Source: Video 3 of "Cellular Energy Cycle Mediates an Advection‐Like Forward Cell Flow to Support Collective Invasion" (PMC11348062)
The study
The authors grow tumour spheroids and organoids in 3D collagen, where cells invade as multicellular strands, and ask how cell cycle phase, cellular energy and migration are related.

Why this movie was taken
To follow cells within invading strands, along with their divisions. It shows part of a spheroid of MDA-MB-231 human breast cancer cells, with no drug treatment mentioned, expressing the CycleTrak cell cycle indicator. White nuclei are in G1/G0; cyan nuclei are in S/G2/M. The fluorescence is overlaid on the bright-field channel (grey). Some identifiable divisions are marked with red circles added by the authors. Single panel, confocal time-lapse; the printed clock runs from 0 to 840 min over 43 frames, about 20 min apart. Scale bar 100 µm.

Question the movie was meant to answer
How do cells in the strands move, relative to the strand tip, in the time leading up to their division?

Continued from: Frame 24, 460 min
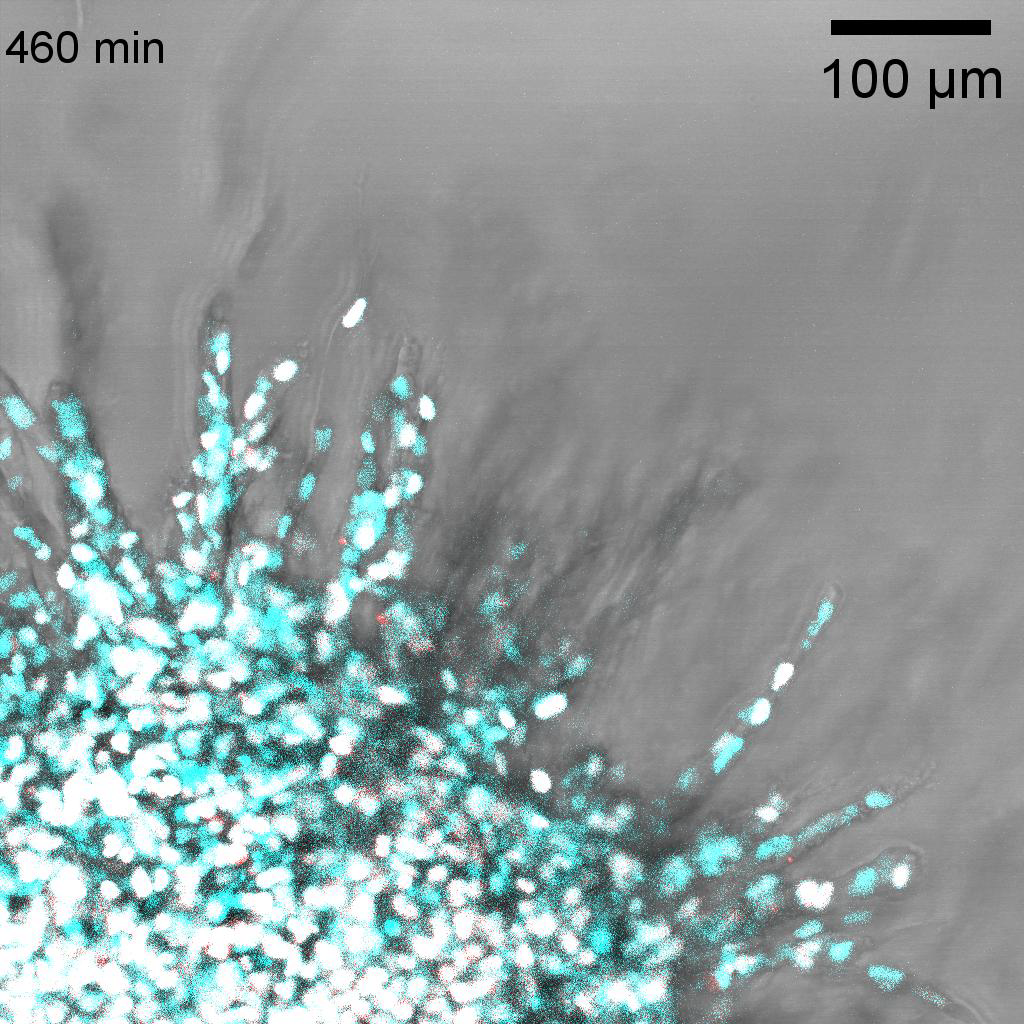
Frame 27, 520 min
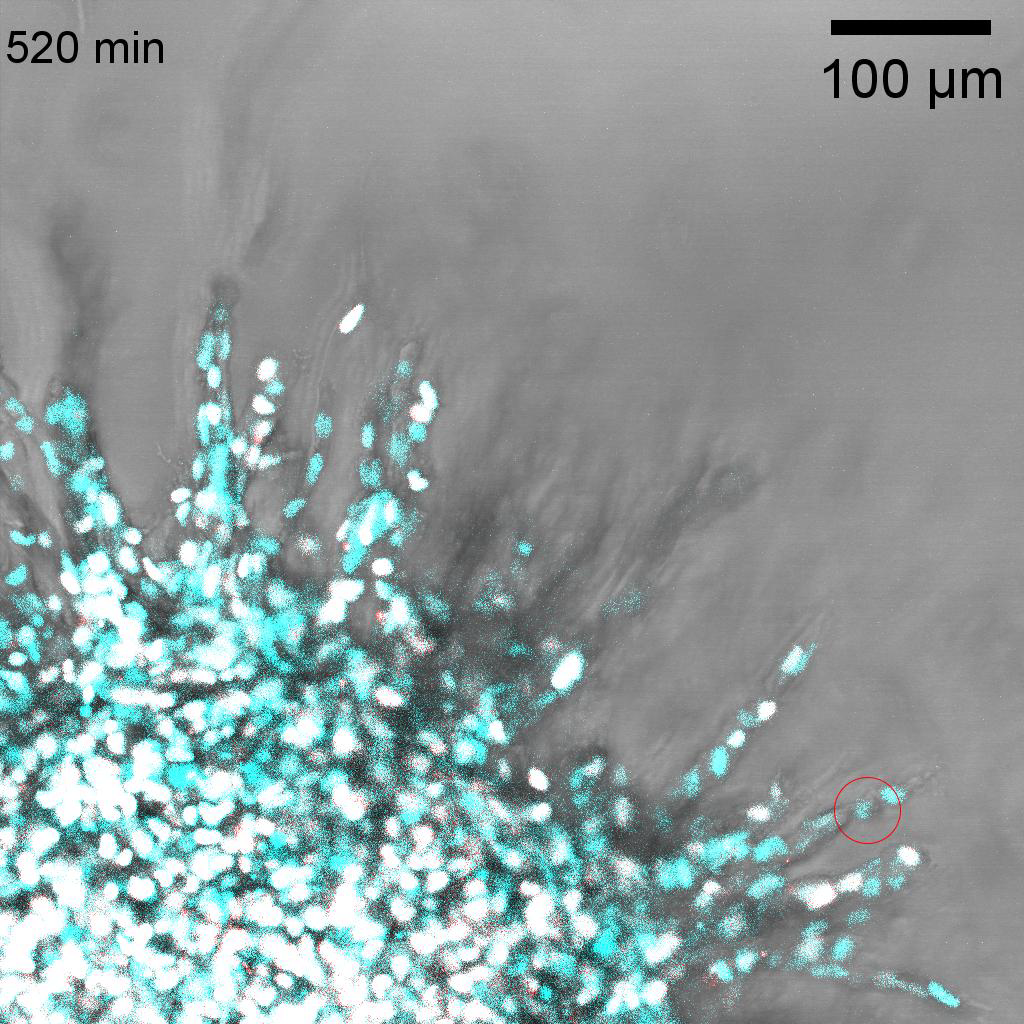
A cell just behind the leader of the strand beside the long flank strand is entering division, the first marked since 280 min. The circle appears at 520 min around one small, dim nucleus with S/G2/M signal; the brighter S/G2/M leader, about 20 µm ahead, lies on the circle's edge and is a neighbour, not a sister. The divider had probably crept up about 8 µm behind the leader since 460 min, while the leader gained about 10 µm. It is therefore approaching mitosis near the front without holding the tip.

The long flank strand first withdraws as a train: by 500 min its S/G2/M front nucleus and two G1/G0 followers have slipped back about 10-25 µm. This fits lost front anchorage transmitted along coupled cells, though coupling is inferred. By 520 min a G1/G0 nucleus lies level with the S/G2/M front nucleus, probably the first follower catching up.

Elsewhere, the lowest strand's bright S/G2/M cell makes the largest gain, about 40 µm. The G1/G0 cell at the middle margin re-advances about 25 µm, and another G1/G0 leader gains over 10 µm. Forward movement therefore remains possible in both phases.

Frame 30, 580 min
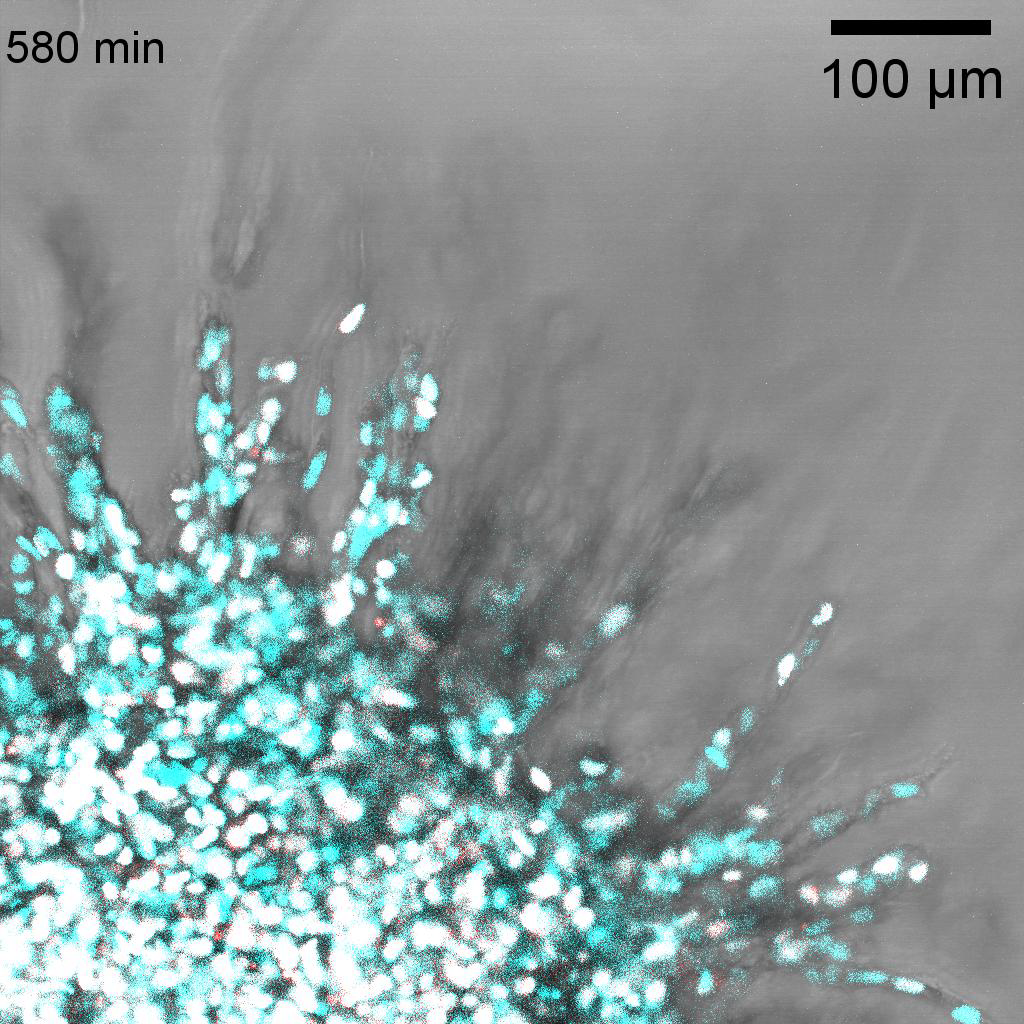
The cell just behind the leader of the adjacent strand completes chromosome separation, so the mother is not the leader. At 540 min its nucleus is a narrow bar set across the strand, as a metaphase plate would look from the side; at 560 min two small nuclei lie about 15 µm apart in its place. Both keep the S/G2/M signal, which is expected: in another movie of these cells, condensed chromosomes and daughters keep it for at least 100 min, so this signal seems to mark chromatin whenever the G1 marker is absent. Chromatin labels stay bright through mitosis and early G1 in related reporters [PMC13705591]. The leader ahead creeps about 8 µm with its process extended, so this division does not dislodge the tip.

The long flank strand recovers its lost ground. A G1/G0 nucleus moves out about 35 µm by 540 min, leaving the dim S/G2/M nucleus behind, which fits another leader exchange after overlap; a G1/G0 follower climbs about 28 µm.

Both phases invade elsewhere: the middle-margin G1/G0 cell surges about 45 µm by 560 min and stalls, dimming probably through focus, while the lowest strand's S/G2/M leader advances about 18 µm.

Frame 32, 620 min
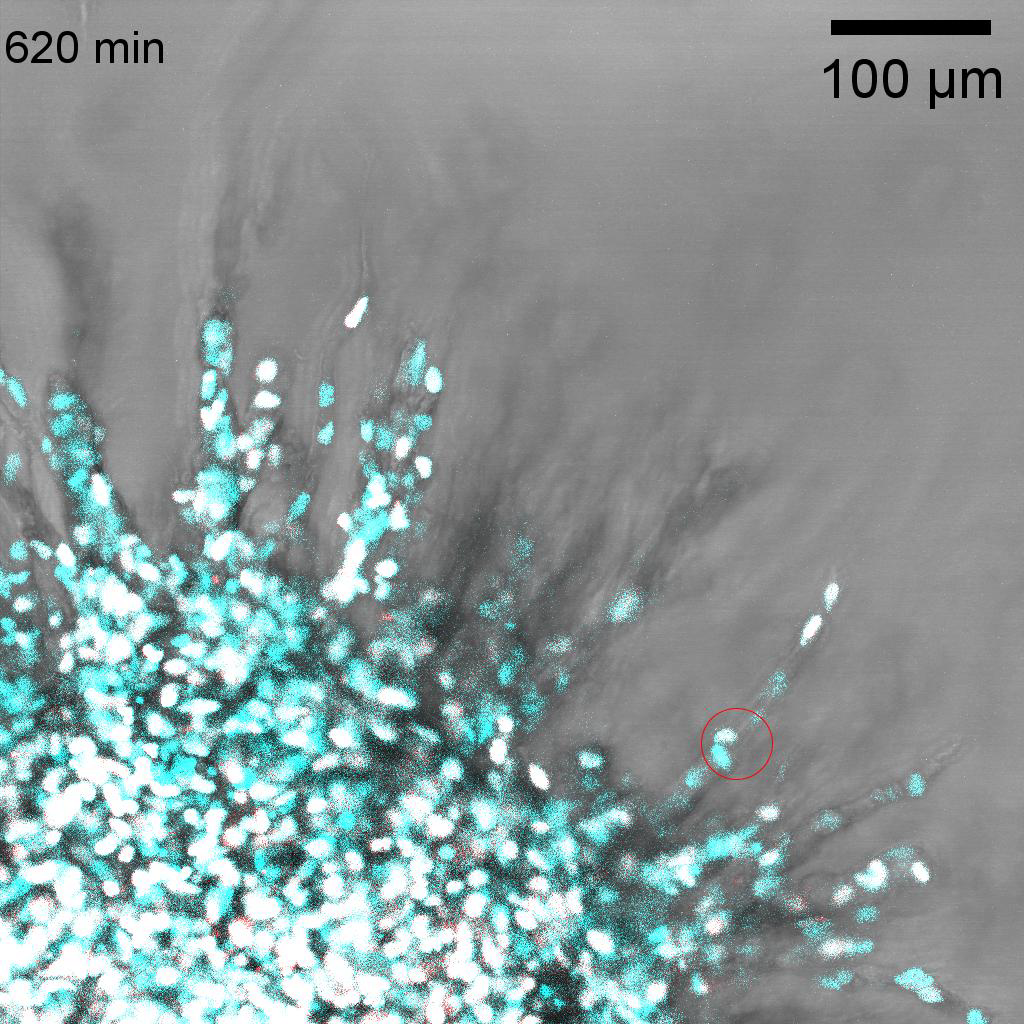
A division is now marked well inside the long flank strand, so dividing cells are not confined to its front. The circle, present by 600 min, holds two nuclei: a bright, compact S/G2/M nucleus elongated across the strand, as an edge-on metaphase plate would be, and a neighbour that carries G1/G0 signal. The S/G2/M cell is the likely divider, since a cell with the G1 marker should not be in mitosis. It lies roughly 100-120 µm behind the leading nucleus.

This cell can be followed back with fair confidence. It never led the strand in that time; it climbed about 40 µm tipward between 320 and 420 min, slipped back about 10 µm by 480 min, and has held place since. Its approach to division thus included an advance, but one that ended about three hours before the circle.

Division here does not stop the cells ahead. The G1/G0 leader slips back about 10 µm, then recovers and gains ground after 600 min, while the G1/G0 follower climbs steadily by about 30 µm. The front pair can therefore probably generate its own traction while cells behind hold still. Elsewhere, an S/G2/M leader in the rightmost upper strand gains about 8 µm.

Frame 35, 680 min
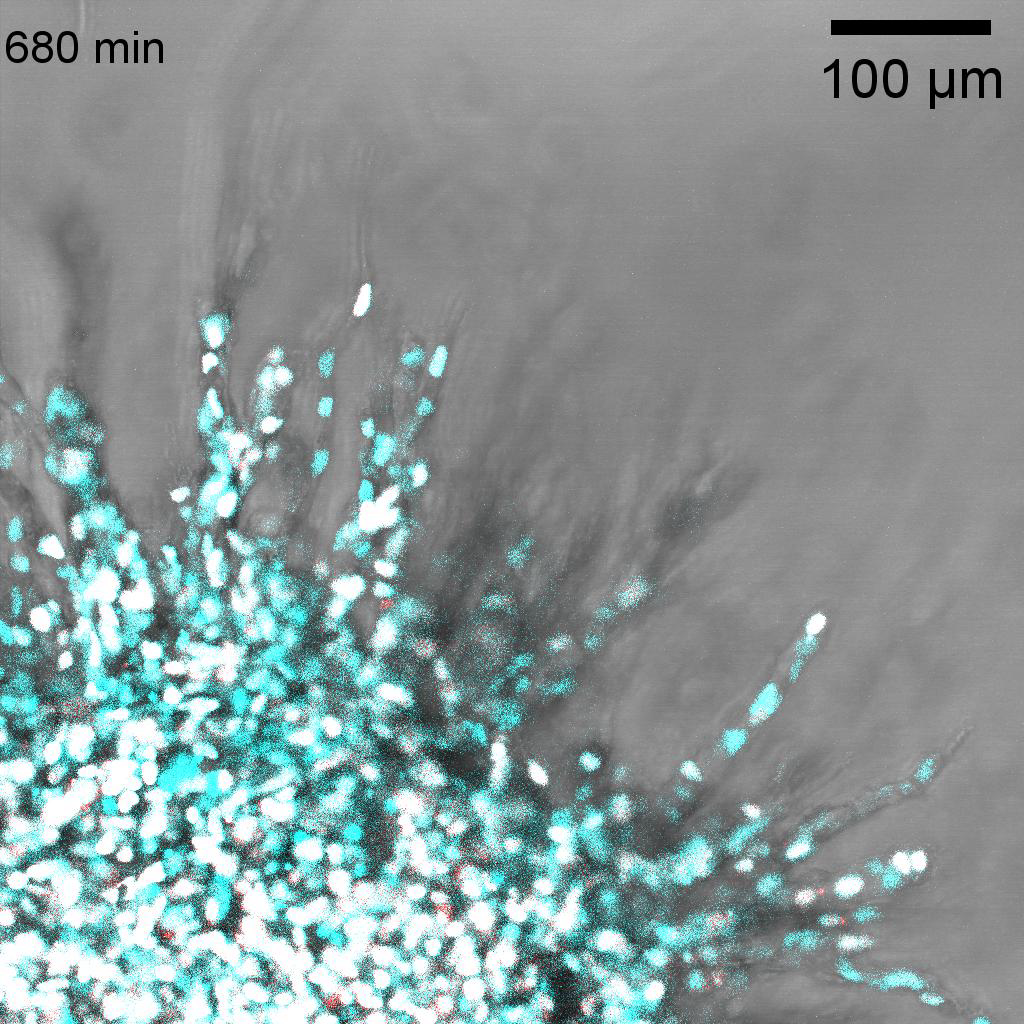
The interior division of the long flank strand resolves at 640 min: two compact nuclei with S/G2/M signal lie along the strand where there was one, slightly tipward of it, while the G1/G0 neighbour has fallen back. The sisters then spread from about 14 to more than 30 µm apart, and the front one moves roughly 25 µm tipward by 680 min, so the daughters re-enter migration quickly. Crossing neighbours make their later identity less sure. The circle is gone by 660 min.

The tip changes hands. By 640 min the brighter G1/G0 follower is ahead of the earlier leader, which drops back about 50 µm by 660 min; the new leader surges, then retreats about 20 µm by 680 min. Below it, a dim S/G2/M nucleus climbs probably 30 µm to sit just behind.

In the rightmost upper strand, a G1/G0 cell advances about 12 µm while its G1 marker fades and the nucleus stays bright. The detached G1/G0 cell keeps its signal, so this is probably S-phase entry during migration rather than focus. Three S/G2/M cells climb the thin upper strand by about 15-30 µm, and the leader beside the flank strand gains about 13 µm as its process lengthens.

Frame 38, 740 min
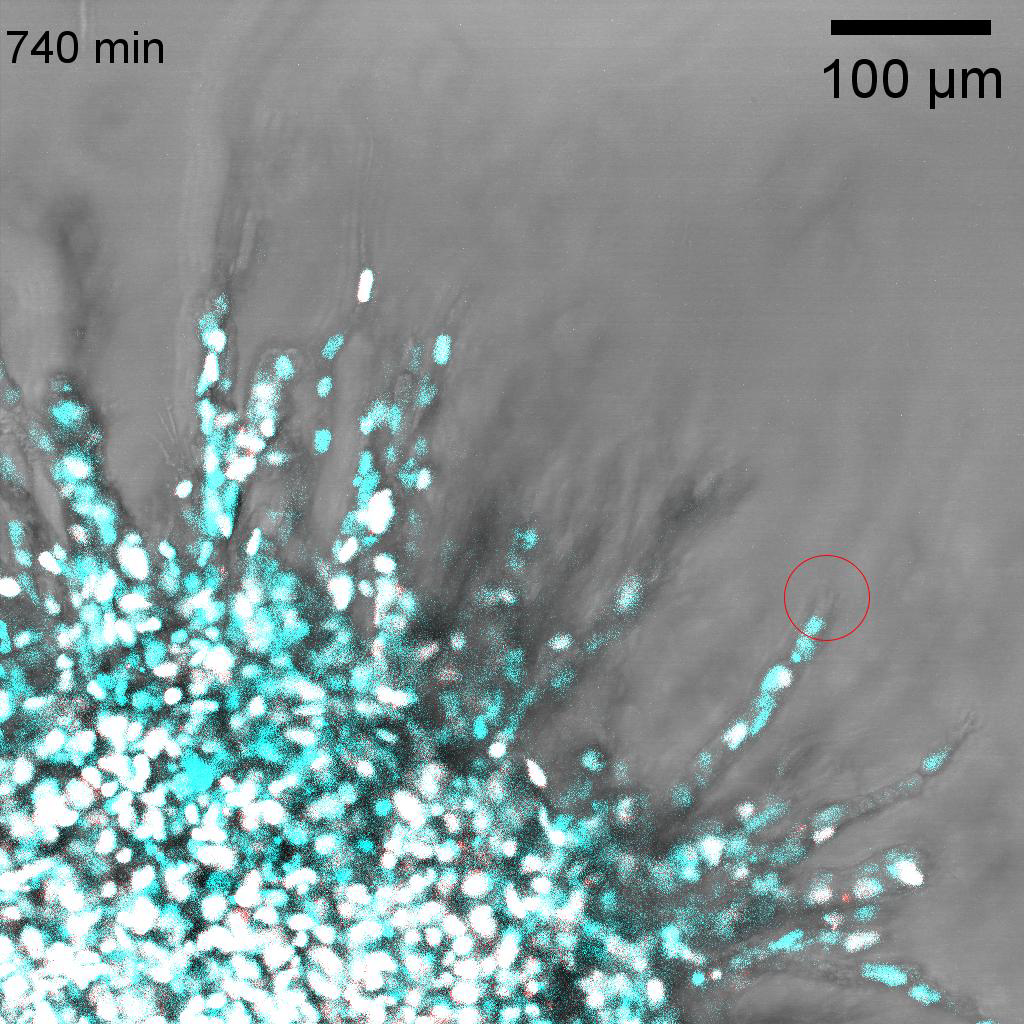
The long flank strand gives the clearest sequence yet of a cell taking the front shortly before a marked division. By 700 min its G1/G0 leader has slipped back about 28 µm while the S/G2/M nucleus just behind it moves about 10 µm forward and is left at the tip. The G1/G0 nucleus continues to about 40 µm behind, so this is a physical exchange rather than S-phase entry by the leader.

The new leader then holds the tip until a circle appears there at 740 min. The circle is centred slightly ahead of its single compact nucleus, so mitosis may be only starting. If this cell is the mother, it had probably climbed about 40 µm since 620 min; its last step to first place owed more to the old leader's retreat than to its own advance.

In the rightmost upper strand, the cell losing its G1 marker gains another 8 µm and now leads, with most of that marker's signal gone. Entering S phase has not stopped it from moving forward. Three S/G2/M cells in the thin upper strand climb about 12 µm with similar spacing. The G1/G0 leader beside them gains about 9 µm, so advance is still not exclusive to S/G2/M.

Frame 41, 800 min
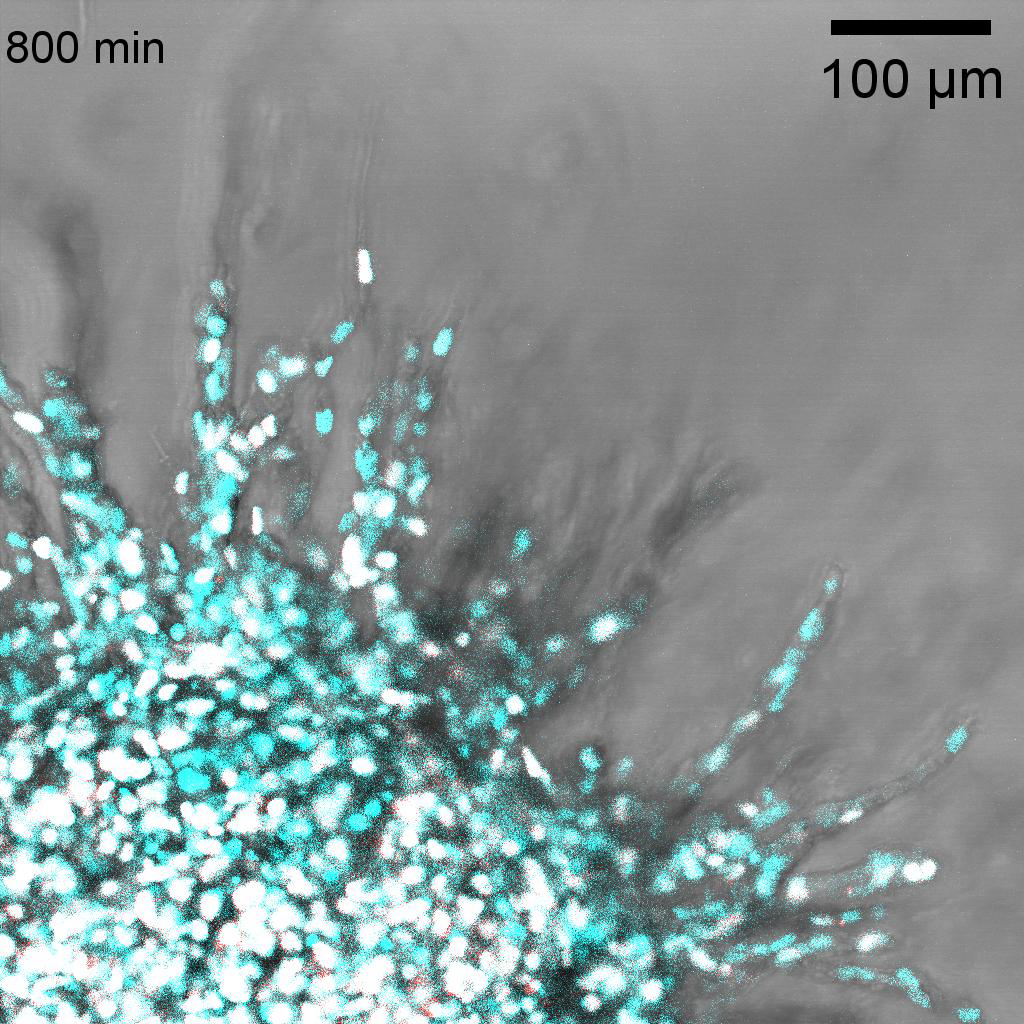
The cell leading the long flank strand divides along the strand, leaving one daughter at the tip. At 760 min its chromatin is a thin bar about 14 by 5 µm set across the strand, as a metaphase plate would look from the side. By 780 min a small compact nucleus lies about 20 µm ahead of a second one along the strand axis. This confirms that the new leader was the mother. The front daughter starts about 20 µm beyond the plate, while the rear one stays close to where the plate was, touching an S/G2/M neighbour. The narrow track probably orients the spindle, so division itself carries a nucleus forward. Both keep S/G2/M signal, as expected before the G1 marker returns. The pair barely shifts by 800 min, when the circle is gone.

In the adjacent strand, the S/G2/M leader's nucleus advances about 20 µm into a process whose end stays put, so the cell body is catching up with its protrusion. The three S/G2/M cells above, and the G1/G0 leader beside them, each gain about 12 µm. A cell with G1/G0 signal beyond the middle margin retreats about 25 µm.

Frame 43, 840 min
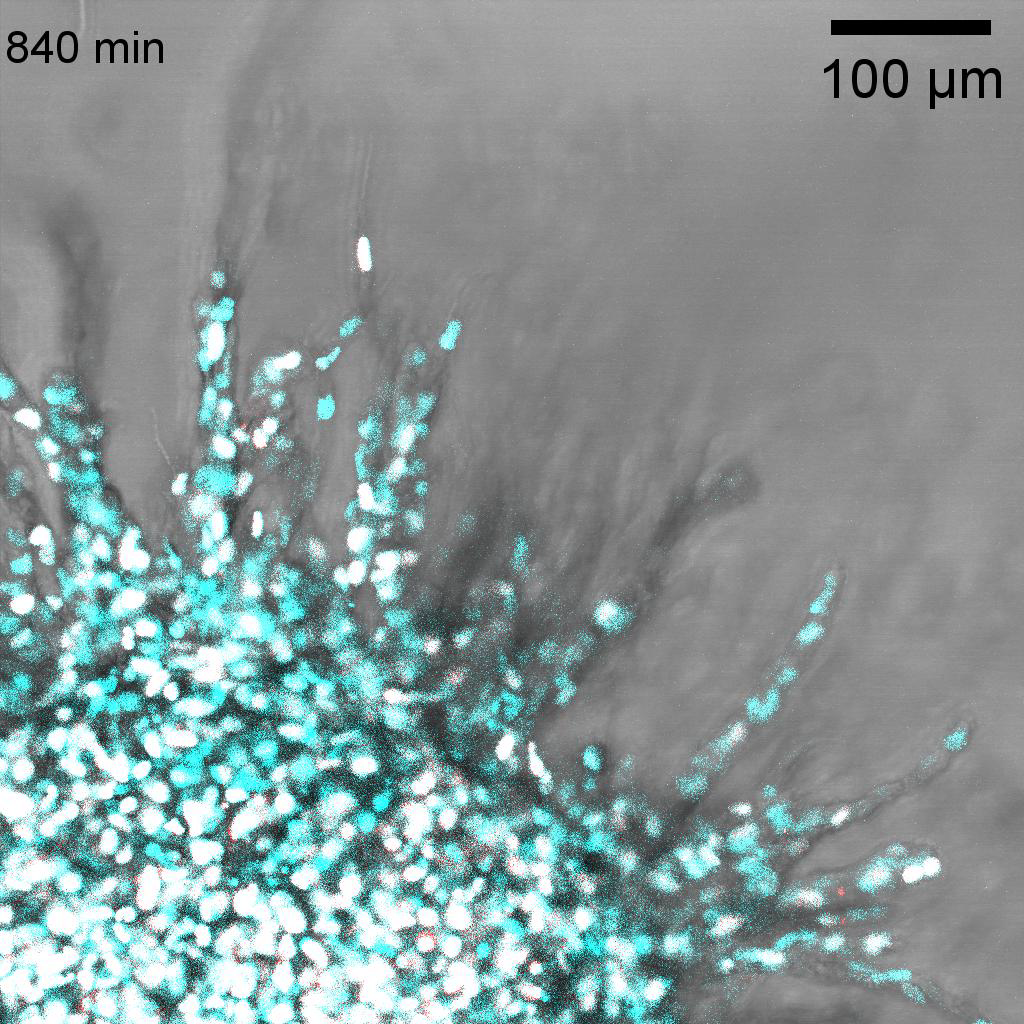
The daughters hold the tip of the long flank strand and the cells behind close up on them, so the front keeps its grip after division. The front daughter stays within a few micrometres of its 800 min position. The rear one moves about 10 µm tipward by 820 min, and by 840 min the two nearly touch. Behind them, a follower with some G1/G0 signal climbs about 30 µm, while another G1/G0 cell farther back loses about 10 µm. Both daughters still lack the G1 marker an hour after separating, as daughters of these cells do elsewhere.

Upper cells in both phases creep outward, the G1/G0 leader and the three S/G2/M cells by about 4-8 µm. The newly S/G2/M leader of the rightmost upper strand also edges forward, while the adjacent flank strand's leader stalls.

No new division is marked. Two mothers, the flank leader and the interior cell, had probably moved about 40 µm tipward beforehand, and the one behind the adjacent leader crept forward. The leftmost tip's mother did not advance, and the fifth cannot be followed. This supports premitotic advance as a tendency, but few, selectively marked divisions cannot establish a rule.

